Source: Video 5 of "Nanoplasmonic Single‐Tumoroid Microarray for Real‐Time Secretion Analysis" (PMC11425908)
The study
The authors grow human colorectal cancer tumoroids from the HCT116 line and three patients (MS, NW, NS), place them singly in microwells on a gold nanohole sensor, and record VEGF-A secretion, size and movement in normoxia, hypoxia or hypoxia after actinomycin D.

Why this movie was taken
It is one of twelve example time-lapses, one per tumoroid type and condition. Listed as an MS patient-derived tumoroid in hypoxia (1% oxygen), without drug. Label-free bright-field, 10× objective, cropped to one microwell unit: a central tumoroid well and a smaller detection well on each side, joined by channels with micropillars that block cells and debris. The pale vertical strip over the left detection well is probably the highlighted spectrometer slit. VEGF-A signal is not shown. Frames about 10 min apart; clock 0 to 20.39 h. Scale bar 100 µm.

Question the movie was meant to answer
How do the tumoroid's shape, size and position behave over about 20 h in this condition?

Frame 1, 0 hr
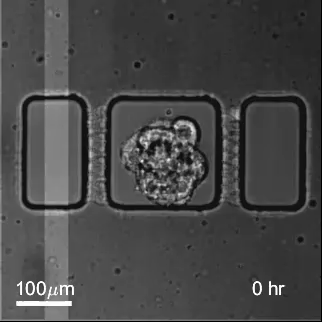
The living part of this system is a single tumoroid, listed as grown from colorectal cancer patient MS: a compact ball of epithelial tumour cells held together by cell-cell adhesion, which in such cultures often organise around fluid-filled lumens. Its cells normally proliferate, shed dying neighbours and secrete factors such as VEGF-A, which would diffuse through the pillared channels to the detection wells while the cells stay behind. At 1% oxygen, cells in general stabilise HIF-1α, raise VEGF-A transcription and shift toward glycolysis; the experiment asks whether the tumoroid keeps its form, grows, shrinks or moves under that stress, since those behaviours bear on how to read its secretion.

At the start the tumoroid is a cohesive, multilobed mass about 155–160 µm across, resting against one wall of its well with free space on the other sides. A rounded lobe some 45 µm wide bulges from its upper edge, with a bright rim around a greyer centre; it could be a small cyst or a budding cell cluster, and a swollen bleb is less likely at that size. The dense, mottled interior reflects thick, overlapping cells, perhaps with dead material, but bright-field cannot establish viability. One small round body, about 10 µm wide, already lies on the floor just beyond the upper edge, probably a shed cell or debris from before imaging. Both detection wells are free of cells.

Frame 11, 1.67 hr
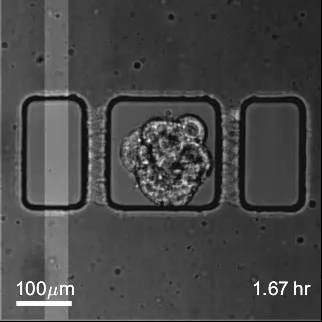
The tumoroid's cells are actively rearranging while staying bound together: its outline remodels without shedding visible cells or moving off the well wall. The shift is gradual. The upper shoulder rounds and rises, the small round lobe travels about 15 µm sideways with it, and the adjacent flank bulges outward by several micrometres as notches in the lower outline smooth out. The opposite flank barely moves, so rigid rolling of the whole mass does not fit well; a partial tilt could contribute.

Cortical actomyosin tension and shifting cell-cell contacts probably drive this reshaping. The projected outline grows only slightly, and in under two hours that more likely reflects spreading, tilting or some fluid uptake than proliferation. The lobe persists and now shows a clearer inner ring, which further disfavours a transient bleb and suits a small cyst or a rounded cell cluster. Such motility shows that at least some cells are probably alive, but without a normoxic comparison it cannot be credited to hypoxia.

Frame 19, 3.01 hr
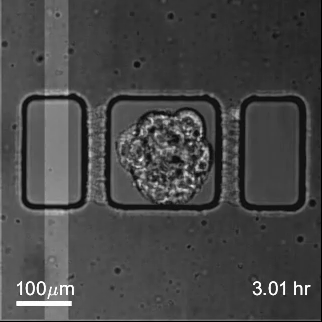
The tumoroid keeps reshaping and now occupies more of its well, while its cells stay together as one mass. Its outline widens from roughly 163 to 172 µm in both directions. The left flank advances gradually by about 8 µm; the upper edge rises about 11 µm, much of it in the last ten minutes or so. Division alone is unlikely to enlarge the outline this quickly, so flattening, turning or fluid uptake fits better. The flank cells also come into sharper view, which suits a partial tilt, though a focus shift could contribute.

The upper lobe blends more broadly into the main body, and its inner ring gives way to granular texture. That weakens the case for a simple cyst and favours a cell cluster, perhaps being drawn in by adhesion and cortical tension. Small dark round spots near the right edge could be dying cells or vacuoles. The lower edge lifts only slightly, so the tumoroid barely travels.

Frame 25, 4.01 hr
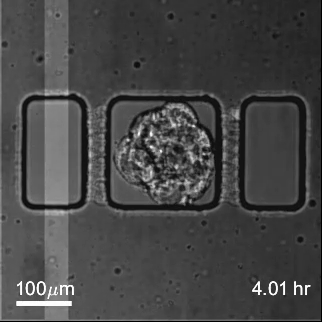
The tumoroid is now turning as well as reshaping, with its cells still bound together. The upper lobe swings some 15–20 µm leftward and rises about 20 µm while the left-flank lobe moves downward by about 25 µm. These linked shifts fit a counterclockwise turn of roughly 20°, so the earlier notes probably underrated rotation. The movement is slight at first and clearer from about 3.5 h. Coordinated cell crawling and uneven traction against the well could drive it, but passive settling of a lopsided mass remains possible.

The turn is not purely rigid: a dark cleft sharpens between the left lobe and the main body, a notch forms below it, and the right flank fills out against the wall. These changes suggest that cell groups are sliding or tightening at their boundaries, although tilt could also bring the cleft into view. The upper lobe stays recognisable, which weakens the idea that it is being absorbed. The outline expands to about 180 µm and reaches the upper wall, so confinement may increasingly shape the tumoroid.

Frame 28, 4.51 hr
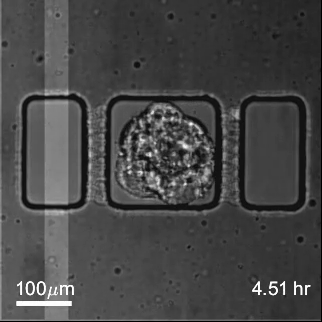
The tumoroid is now turning in a coherent, sustained way, and faster than before. Its upper lobe sweeps about 30 µm leftward along the well wall, the left-flank lobe descends by a similar distance, and bright material at the lower edge is carried to the right. These matched motions amount to roughly 20–25° counterclockwise in half an hour, with no obvious pause. A small projection that appears on the upper-left shoulder is carried along before it is lost from view; it could be a cell protrusion or attached debris.

Passive settling of a lopsided mass now looks less likely, although fluid drag remains possible. In other epithelial spheroids, cells with aligned crawling and actomyosin traction rotate the whole cluster; something similar probably operates here, implying that ATP supply is still adequate. The notches soften while the outline stays near 180 µm, so the cells are also remodelling locally without measurable growth. Some of the earlier apparent expansion may have been a change in orientation.

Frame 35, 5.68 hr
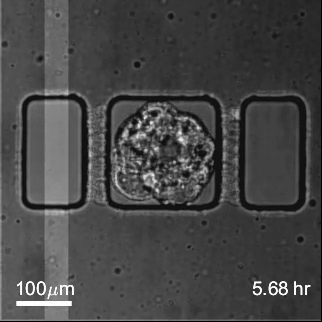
The tumoroid has largely stopped turning and gone back to local reshaping. Its upper lobe drifts only about 10 µm leftward in 70 minutes, against roughly 30 µm in the previous half hour, and the bright cluster beside the lower cleft barely moves. The turn called sustained earlier was therefore a burst. The tumoroid now reaches close to the upper, lower and right walls, so its lobes may be jamming there; a loss of aligned traction between its cells is also possible.

The lower-left lobe fills out by some 5–8 µm and gains a smooth, thin rim around a paler interior. It is probably flattening against the well floor or taking up fluid. A smoother grey patch about 25 µm across emerges in the centre from about 5 h and persists, perhaps an opening lumen or a thinner region, though a focus shift could reveal it. On the right flank, a small lobe with dark round inclusions becomes more distinct; these could be vacuoles or dying cells. No cells visibly detach.

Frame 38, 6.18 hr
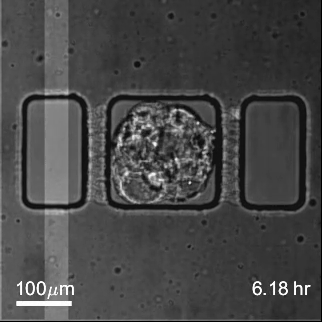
The tumoroid has started turning again, steadily rather than in a sudden jump, so its halt was a pause and lasting jamming against the walls now looks unlikely. Its upper lobe moves about 20 µm leftward, the bright cluster by the lower cleft about 10 µm rightward, and the dark inclusions on the right flank rise about 20 µm: roughly 10–15° counterclockwise in half an hour. Keeping the same direction while nearly touching all four walls suggests that traction among its cells has realigned, although external drag is not excluded.

Cell groups also shift relative to one another. The lower-left lobe rounds into a smooth-rimmed dome with a finer, paler interior, while the neighbouring lower-right edge lifts by several micrometres and the cleft between them closes at the outline. Fluid uptake or a cyst coming into view could explain the dome. The projected outline is still enlarging, from about 185 to 190 µm, as the tumoroid fills toward the walls; flattening or fluid uptake fits this pace better than division. The central grey patch turns broader and more textured, which weakens the case for a discrete lumen. No cells visibly detach.

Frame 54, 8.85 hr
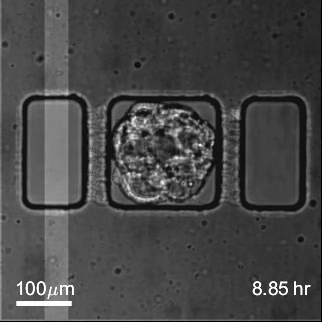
The tumoroid has stopped turning and is remodelling in place, dividing into better-defined lobes. Its lower-left dome stays against the same part of the well for over two and a half hours, so the renewed turn was another short burst, and calling lasting jamming unlikely was premature. Contact with the walls may be restraining it, or traction among its cells may have lost alignment.

Cell groups still move locally. A low cap stands out at the upper-left edge from about 7.5 h, then becomes a rounded lobe bounded by a notch. By about 8 h a smaller lobe forms beside the dome as the cleft between them reopens. Sorting or tightening at cell-group boundaries probably shapes these lobes; tilt could also expose them.

The dome does not enlarge and its interior turns more textured, which weakens the fluid-uptake explanation for it. The darker central region persists, but could be a lumen, dead material or thick tissue. The outline peaks at about 190–195 µm near 7 h and then holds or slips slightly, so the enlargement of the first hours has ended; the walls may set that limit. No cells visibly detach.

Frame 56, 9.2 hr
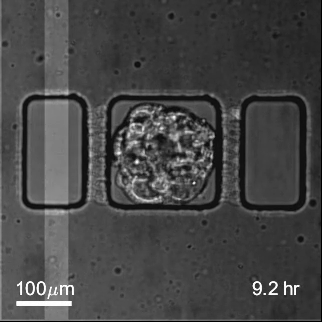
The tumoroid is still dividing into lobes in place, and its upper interior now shifts relative to its outline. Dark and ringed features beneath the upper-left lobe and in the centre move some 8–14 µm downward, mostly in the first ten minutes, while the lower dome stays put. The outer edge barely travels, so a small out-of-plane roll or sliding of inner cell groups fits better than another in-plane turn.

The upper-left lobe becomes fuller and its notch deepens. On the lower-left flank, a faint bulge becomes a distinct small lobe, and between the two lower lobes a rounded body about 25 µm across comes into view, probably a large cell or small cluster. Contraction at cell-group boundaries could separate these parts, but tilt or sharper focus may simply expose them. Small round bodies protrude from the upper-right flank; these may be blebs or dying cells, though none visibly detaches. The outline shows no clear growth.

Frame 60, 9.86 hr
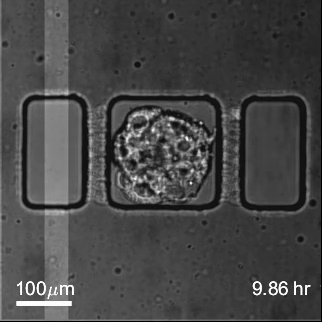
The tumoroid is compacting slightly and pulling away from the right wall while its interior reorganises. Its upper edge drops about 4 µm midway, then in the last ten minutes the right flank withdraws some 6–10 µm. A thin, tapered strand about 20 µm long is left reaching from this flank to the wall. It is probably a retraction fibre or stretched cell edge, which would mean the cells had gripped the wall, though matrix or debris is possible. Actomyosin contraction could drive the withdrawal; rolling could contribute.

From about 9.5 h, several round bodies with bright rims and dark centres, roughly 20–30 µm across, become distinct in the upper-left lobe and right interior. The well walls keep their sharpness, so rolling or local reorganisation is likelier than refocusing. Small lumens or vacuolated cells would fit. The rounded body between the lower lobes merges into surrounding texture, weakening its reading as a stable cluster. Growth remains unsupported, and death cannot be judged from shrinkage this small.

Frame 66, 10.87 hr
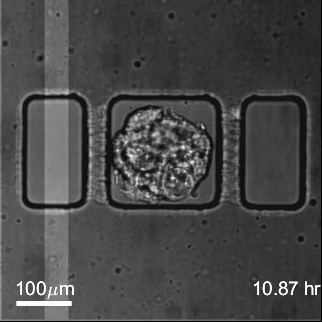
The tumoroid's interior and surface keep reorganising while it holds its place, and it lets go of the right wall. The strand to that wall is gone by about 10.4 h without an obvious jump of the flank, so it was probably released or drawn back in, and the edge behind it smooths. At the lower right, a tapered projection ending in a small knob becomes clearer, perhaps a trailing cell edge or an extruding cell.

Inside, the ringed body in the upper-left lobe fades after 10.4 h and leaves granular texture, while from about 10.5 h a rounded compartment some 50 µm across, filled with bright granules, comes into view at the lower right. With the well walls still sharp, a slow out-of-plane roll or cell groups sliding past each other fits better than new lumens forming. That weakens my earlier reading of the ringed bodies as stable lumens.

Small round bodies persist at the upper right, possibly blebs or dying cells. The round body that now shows beside the upper notch is probably not newly shed: one lay on this same spot of floor at the start, was covered as the tumoroid enlarged, and is uncovered as its edge draws back. The outline holds near 180 µm, showing no growth.

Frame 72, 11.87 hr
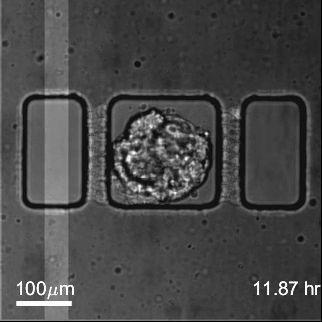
The tumoroid is still overturning internally while its outline rounds up in place, and it may now be leaving small bodies behind. The rounded lower-right compartment narrows gradually from about 50 to under 40 µm by 11.5 h, then loses its rim, while a smooth outer layer and an elongated ringed structure emerge under the upper-right edge. In the last twenty minutes the interior sinks by about 10 µm and the upper edge drops some 5–10 µm, while the lower edge stays against its wall. Such opposed behaviour, beside sharp well walls, suits an out-of-plane roll or cell groups sliding over one another; emptying of a cyst is possible for the compartment alone.

A dark crescent deepens between the inner mass and the lower-left rim, suggesting that these groups are tightening or parting along a boundary, although tilt could expose it too.

At the lower right, the tapered projection disappears but its knob, about 10 µm wide, stays put, now outside the smoothed edge on floor that was bare at the start, so the tumoroid probably deposited it. Of the small bodies beyond the upper edge, one occupies the spot where a body already lay at 0 h, so only the others can be new. They could be extruded cells or fragments, but their viability is unknown. There is no sign of growth.

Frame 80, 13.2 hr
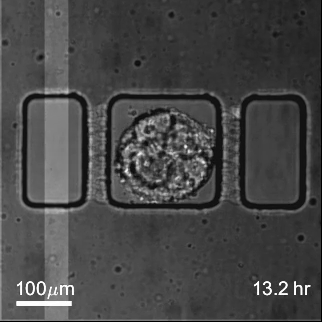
The tumoroid rounds into a more compact disc, then shifts as a unit away from the left wall and onto the right wall. From about 12.4 h the notch between its upper-left lobe and left flank fills in, probably as tension and adhesion at cell-group boundaries smooth the surface. In the last ten minutes its left edge and the ringed body in the upper lobe both move about 8–10 µm rightward, while the lower-left corner is vacated. Released grip on that side, with traction or rolling, would explain such a step; drag is possible. Its width stays near 175–180 µm, so growth remains unsupported.

Inside, a rounded compartment with a dark hollow stands out again at the lower right by 12.4 h, then blurs by 13 h. This return weakens my cyst-emptying option and favours slow rolling. The ringed body could be a small lumen or a vacuolated cell. A small body beyond the upper-left edge creeps some 20 µm along the rounding edge, then stays when the mass steps away, so it is probably detached but nudged or loosely held by the surface, not glued to the floor. Beaded bodies on the left flank could be blebs or dying cells.

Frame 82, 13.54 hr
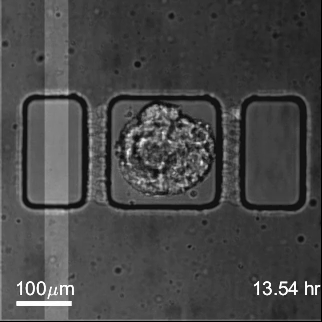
The tumoroid moves toward the upper wall while a lobe pushes out ahead of it, so the smooth disc in my last note was only a passing shape. Its lower edge lifts off the well wall and rises about 12 µm. A rounded interior compartment climbs some 25 µm, faster in the second ten minutes. The interior outpacing the outline best fits an out-of-plane roll, with cell groups sliding past one another.

In the last ten minutes a granular lobe about 70 µm wide emerges at the upper edge, with a notch on each side. It is far too large for a bleb and is probably a cell group squeezed out or rolled into profile, perhaps helped by contraction along its boundaries. The ringed body there disappears, which weakens a stable lumen.

Two small bodies near the lower wall stay put as the edge withdraws. This confirms that they are detached and argues mildly against fluid drag, unless they are stuck to the floor. The outline's overall size barely changes.

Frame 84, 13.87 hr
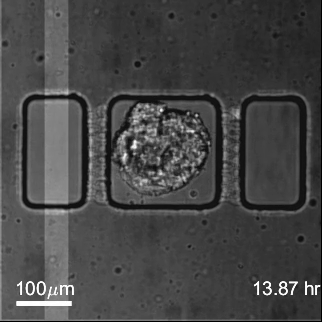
The tumoroid resumes turning in plane and steps back toward the left wall, again in a burst. For the first ten minutes it almost holds still. Then its upper lobe swings about 20 µm leftward, beads and a knob on the right flank climb 20–25 µm, and the left flank descends slightly, a counterclockwise turn of roughly 10–15°. The whole mass also shifts about 7 µm left, releasing the right wall. Traction among cells that has realigned probably drives this, in the same direction as the earlier turns. A detached body near the lower right stays put, arguing against drag unless it is stuck.

The lobe travels with the dark cleft beside it, so it is probably an attached cell group and not one being expelled. It flattens toward the upper wall while its left notch opens into a gentler slope, suggesting local yielding or tilt. Ringed bodies on the right flank sharpen briefly, then blur, so they still cannot be called stable lumens. Overall size is little changed.

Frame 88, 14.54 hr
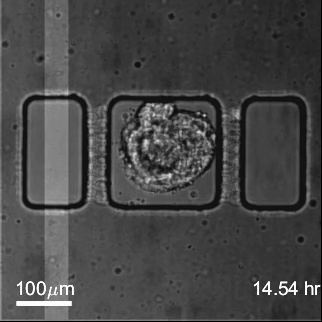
The tumoroid stops turning counterclockwise and crosses back toward the right wall, tethered for a time by its upper lobe. Its body shifts about 10–15 µm rightward in small, steady steps, and its lower edge rises about 5 µm. The lobe stays almost fixed against the upper wall until about 14.4 h, then follows by roughly 10 µm in the last ten minutes. The lobe probably gripped the wall and then let go, though simple wedging is possible.

That lag draws out a narrower neck with deeper notches. Cell-cell adhesion still holds the lobe on, and boundary contraction may add to the pinching. Inside, a dark arc gradually lengthens between a core and a brighter outer layer, suggesting layered cells parting along a cleft; a curved lumen or dead material could look similar, or slight rolling could reveal it.

Small bodies beyond the upper-left flank become exposed and stay behind, so they are probably detached cells or fragments of unknown viability. Growth remains unsupported.

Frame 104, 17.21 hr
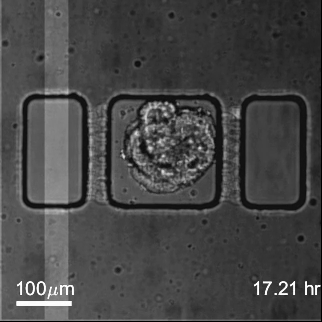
The tumoroid swings once and back, then settles and reorganises internally, with its upper lobe against one wall and its right flank against another. In the first half hour it turns about 10° counterclockwise, its lobe moving left and its right flank climbing; by about 15.7 h it has turned back by roughly 7°. Such a reversal suggests that traction among the cells briefly aligned and was then opposed, perhaps by elastic recoil against the walls, although drag is possible. After that the body wavers by only several micrometres, and the lobe neither separates nor merges, so adhesion still balances whatever tension pinches its neck.

By about 15 h a pale, thin-rimmed layer some 20 µm wide emerges along the lower-left edge, below a dark boundary, and persists. It is probably a cell layer flattening against the floor or sliding past the denser core; tilt could expose it.

The dark arc breaks into separate pockets, which weakens my reading of one continuous cleft. By about 16.4 h another dark hollow, roughly 20 µm across, is distinct at the lower right and holds its position, while a ringed compartment becomes clear in the lobe. Their persistence fits small lumens better than passing roll effects, although vacuoles or dead-cell spaces remain possible.

Small bright bodies cling to the left flank, perhaps blebs or shed cells. The outline, roughly 160–165 µm across, shows no growth.

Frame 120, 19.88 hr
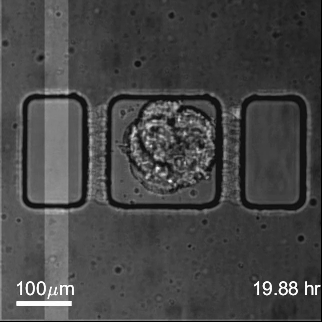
The tumoroid stays parked against the upper and right walls while its lobe is drawn more broadly into the body and its inner cell groups rearrange. The lobe's ringed compartment fades after about 18.5 h. Its base then widens and the left notch becomes a shallow shoulder, while the right notch remains, so adhesion is probably gaining over the tension that pinched the neck; rolling could contribute.

The dark pockets join into a curved cleft by about 18.5 h, outlining a rounded core some 60 µm wide. Sliding or tightening between this core and the outer cells could produce it, though a curved lumen remains possible. The lower-right hollow is lost by about 18 h, so I was too quick to favour stable lumens there and in the lobe.

The pale lower-left layer persists but narrows as denser granular material approaches its rim. Fine spikes about 10–15 µm long appear on the left flank by 17.7 h and last, perhaps protrusions, retraction fibres or debris. The outline shows no clear growth or break-up.

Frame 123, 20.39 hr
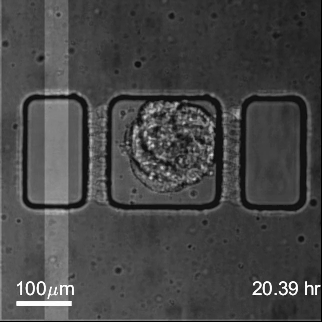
The tumoroid holds its position against the upper and right walls while its inner cell groups keep shifting. The dark gap at the lobe's base fades within about ten minutes, and the upper boundary of the rounded core then dissolves into granular texture, leaving the cleft mainly on the left. Cell groups are probably sliding or closing ranks there; slow rolling could do the same, and either weakens a stable curved lumen. The granular mass draws several micrometres away from the left rim, so the pale lower-left layer widens again: its earlier narrowing was not lasting. A ringed body about 20 µm across appears at the lower right in the last ten minutes, perhaps a vacuolated cell or small lumen.

Over 20 h, the tumoroid stays cohesive, turns and shifts in bursts, and repeatedly reshapes. Its projected outline grows from about 155 µm to a peak of 190–195 µm near 7 h and ends near 165 µm, so the enlargement is largely reversed and no sustained growth or break-up follows. Continued remodelling suggests living, contractile cells, but this movie alone cannot attribute it to hypoxia or show secretion.

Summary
The system is one cohesive ball of colorectal tumour cells, listed as from patient MS at 1% oxygen. Adhesion holds its cell groups together; cortical tension and traction probably reshape and move them. The tumoroid starts multilobed, about 155 µm across (0 h). Its outline widens to about 180 µm by 4 h and peaks at 190–195 µm near 7 h, an area gain of about half that is too fast for division alone. Flattening, tilting or fluid uptake fits better. It turns counterclockwise in bursts (about 3.3–4.5 h, 40°; 5.7–6.2 h, 12°; 13.7–13.9 h, 12°), with pauses between, then swings 10° and back about 7° (14.5–15.7 h). From about 7.5 h it divides into lobes; from about 9 h it compacts, and at 9.86 h it withdraws from the right wall, leaving a strand that is gone by 10.4 h. From 9 to 13.5 h its interior shifts more than its outline, probably by out-of-plane rolling or cell groups sliding. A large lobe emerges at 13.54 h, grips or wedges at the upper wall, and is later drawn back in. From about 15 h the tumoroid stays by the upper and right walls, still remodelling.

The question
The movie answers this partly. Shape and position are clear: the tumoroid stays in one piece, goes from multilobed (0 h) to nearly filling its well (5.68 h), pushes out a lobe (13.54 h) and ends rounder (20.39 h). Its centre finishes roughly 25 µm away, mostly upward, after several reversals. Projected size rises until about 7 h, then falls to about 165 µm, only slightly above its start. I see no sustained growth or break-up. Volume is unresolved, because tilt and flattening alter a projection. The companion movie of an MS tumoroid in normoxia also shows lobes reshaping, and a cyst that swells and shrinks, so such remodelling need not come from hypoxia; one tumoroid per condition cannot settle it. Viability and secretion are not shown.

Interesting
1. The large in-plane turns are all counterclockwise, with only small clockwise returns of about 7° or less. This could mean a chiral bias in traction, or only the tumoroid's lopsided shape in a square well. Elsewhere, single colorectal Caco-2 cells swirl in one fixed direction (PMC12387757), but whole T84 colonies rotate either way equally often (PMC9943890). Confidence is high for the turns, low for chirality. Test: score many tumoroids in round and square wells, with myosin or Arp2/3 inhibitors.

2. The outline expands for about 7 h, then compacts. This could be spreading followed by contraction, or fluid gain and loss. In the companion normoxic MS tumoroid, a thin-walled cyst roughly doubles in width within 4 h and has shrunk by about 11 h, so fluid exchange on this timescale is plausible. Confidence is high for the change, low for the cause. Test: confocal volumes with membrane and lumen dyes, and blebbistatin or a CFTR inhibitor.

3. Small bodies stay on vacated floor (13.87 and 20.39 h) as the tumoroid moves, so it probably sheds cells or fragments, though matrix debris is possible. One body was already there at 0 h, but another appears on floor that was bare then. Their fixed positions argue against drag only if they are not stuck; one crept about 20 µm beside the rounding edge (12–13 h). Confidence is moderate for detachment, low for death. Test: nuclear, caspase-3/7 and membrane-integrity dyes in normoxia and hypoxia, plus suspended beads to report flow.

